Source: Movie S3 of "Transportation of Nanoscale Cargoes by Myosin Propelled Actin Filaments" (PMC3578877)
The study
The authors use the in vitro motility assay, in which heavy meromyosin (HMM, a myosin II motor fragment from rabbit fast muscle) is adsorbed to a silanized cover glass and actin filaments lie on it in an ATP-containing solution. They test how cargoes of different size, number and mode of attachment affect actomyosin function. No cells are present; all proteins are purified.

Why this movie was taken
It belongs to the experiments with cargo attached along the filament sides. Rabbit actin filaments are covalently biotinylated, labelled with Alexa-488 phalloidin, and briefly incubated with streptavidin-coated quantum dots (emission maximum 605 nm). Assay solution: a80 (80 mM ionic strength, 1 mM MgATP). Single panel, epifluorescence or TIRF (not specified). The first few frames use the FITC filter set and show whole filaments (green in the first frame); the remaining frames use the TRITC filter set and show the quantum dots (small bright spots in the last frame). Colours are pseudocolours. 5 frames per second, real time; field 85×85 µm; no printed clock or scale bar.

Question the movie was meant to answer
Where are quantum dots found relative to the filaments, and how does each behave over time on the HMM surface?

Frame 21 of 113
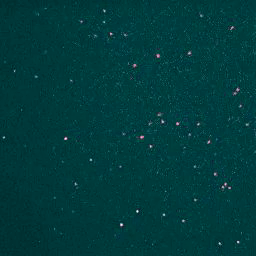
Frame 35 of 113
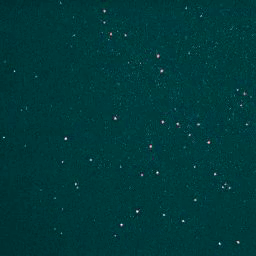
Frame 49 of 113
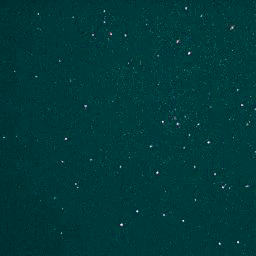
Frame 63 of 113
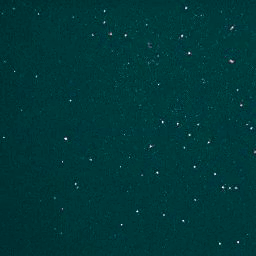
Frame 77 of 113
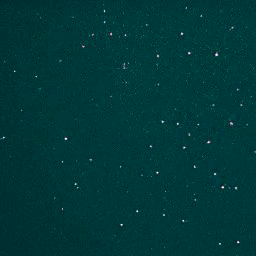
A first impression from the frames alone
Two kinds of held dot: riders caught in view are freed within seconds, dots held from the start stay. Seen: every clear release is of a dot that was watched riding in and being caught. These are the edge dot (held about 2.5 s), the left-going rider (about 1.7 s), the bright central rider (about 6 s, swinging), the bright dot that entered from the edge (about 6 s), the circler and a fainter dot (more than 9 s). About 40 dots held from the start keep their places within about 0.2 µm for most or all of some 18 s, and no clear departure was noted among them. Inference: one arrest process with a lifetime of a few seconds should have freed many of the 40. At least two states therefore seem to coexist: a nearly permanent one, probably dots stuck to the surface or on fully gripped actin, and a reversible one, probably a gliding filament on a weak tether or a few blocking heads. A pooled 'fraction moving' would mix them.

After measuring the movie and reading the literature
Permanently stuck dots versus briefly caught filament riders
In this motility film 48 of 51 glowing particles that sat still at the start stayed put for 18 seconds, while 7 of 8 particles seen being caught on moving filaments were soon freed, a mixture of stuck and carried particles that the authors already warn about.

Two tests the claim needs are missing: dots on HMM without actin, and dots and actin imaged together in this sample. What holds the static dots is therefore inferred.

The behaviour itself is clear. Of 51 sites with a dot when the dot channel opens, 48 are still occupied at the end. Three end early: one fades while blinking and two are near noise. No streak leaves a start-held site, although the same kymographs show riders entering and leaving. Drift is negligible. Eight riders were seen being caught; seven were freed after about 1.6 to 9.4 s, and one was still held after 3.6 s when the film ended. A shared release rate is rejected, even if all three early endings are departures (p 1.7e-8) or only the five clearest catches are used (p 4.8e-7).

A single broad spread of hold times is harder to exclude. Single-distribution models fit worse than a short-lived rider state plus permanent dots, but that comparison assumes ten minutes of steady running and rests on eight catches.

The opening filament frames suggest what the static dots are attached to. Fifteen of 46 lie near actin signal that stays put through all 12 frames, against about 5 expected by local chance. So some sit by immobile actin, while 31 show none and are probably on the surface; dim filaments could be hidden by the thresholded display. Stillness alone cannot tell the classes apart, since a well-held rider is as still as a stuck dot.

Two observations cut against the reader's wording. In Movie S4 the one rider seen caught rotates in place for about 15 s, to the end, and the paper reports 164 s for another. In S5, most start-held liposomes stay (147 of 166), but at least four move off. So 'freed within seconds' and 'held dots stay' describe this quantum dot movie, not every cargo or every catch. What catches a rider is untested.

Finally, the authors make the main point themselves. This movie's legend warns of non-specific dots 'falsely indicating a large number of stationary actin filaments', and the discussion covers temporary stops and trapping without rigid attachment. The figures opened show no hold-time comparison. Intermittent sliding with distinct pauses is known elsewhere (PMC5524339). What is left as new is a small kinetic comparison; the finding is real but ordinary.

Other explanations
1) One arrest process with one rate: rejected; under 1%. 2) One broad distribution of arrests, with static dots as its accumulated tail: single Weibull or Lomax renewal models fit worse (negative log-likelihood 30.4 and 26.6, against 18.8 for an exponential rider state plus permanent dots), and they predict about half of catches lasting beyond 18 s. This assumes 600 s of prior steady running and rests on 8 catches, so it is evidence, not proof. For this rival: S4's rider stays about 15 s, frames 56-130; the paper's 164 s rotation about a dot; and S5's departures of start-held liposomes. About 15%. 3) Artefact (drift, codec freezing, blinking): drift is nil, blinks return to the same site, riders move freely in the same frames; under 3%. 4) Selection: seen releases must be shorter than the record. Real, and it biases the rider mean low, but does not explain zero clear departures among 48 stayers. 5) Catch mechanism (dot trapped between HMM, dead head, biotin cross-link): cannot be separated here.

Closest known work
PMC3578877 (source; opened) is nearest: same two classes, same warning; what is left is only the hold-time comparison. PMC5524339 (opened): actin on skeletal HMM with a trace of slow-releasing G680V myosin moves intermittently, with distinct pauses and a separate count of non-motile filaments; same kind of reversible arrest, no cargo. PMC6494787 (opened by word search, no matching passage; abstract only): dead heads may compromise motility. PMC12056559 (abstract only): simulated pinned filaments rotate or beat, relevant to the circler.

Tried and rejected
Jitter as a classifier: well-held riders (23-28 nm SD at two sites) are as still as start-held dots (median 34 nm), so stillness does not separate the classes. Special catch sites: 1 of 8 lies within 1 um of a static dot, none on clear persistent FITC signal. Late-lighting sites: mostly blinking or dim dots crossing threshold. Automatic hold detection missed swinging holds and split others, so intervals were read from kymographs. S5: 16 start-held spots were lost before frame 140; fading and departure are mixed, at least 4 coincide with moving tracks, e.g. (181,277) and (25,174); not used for rates. S7 too short.

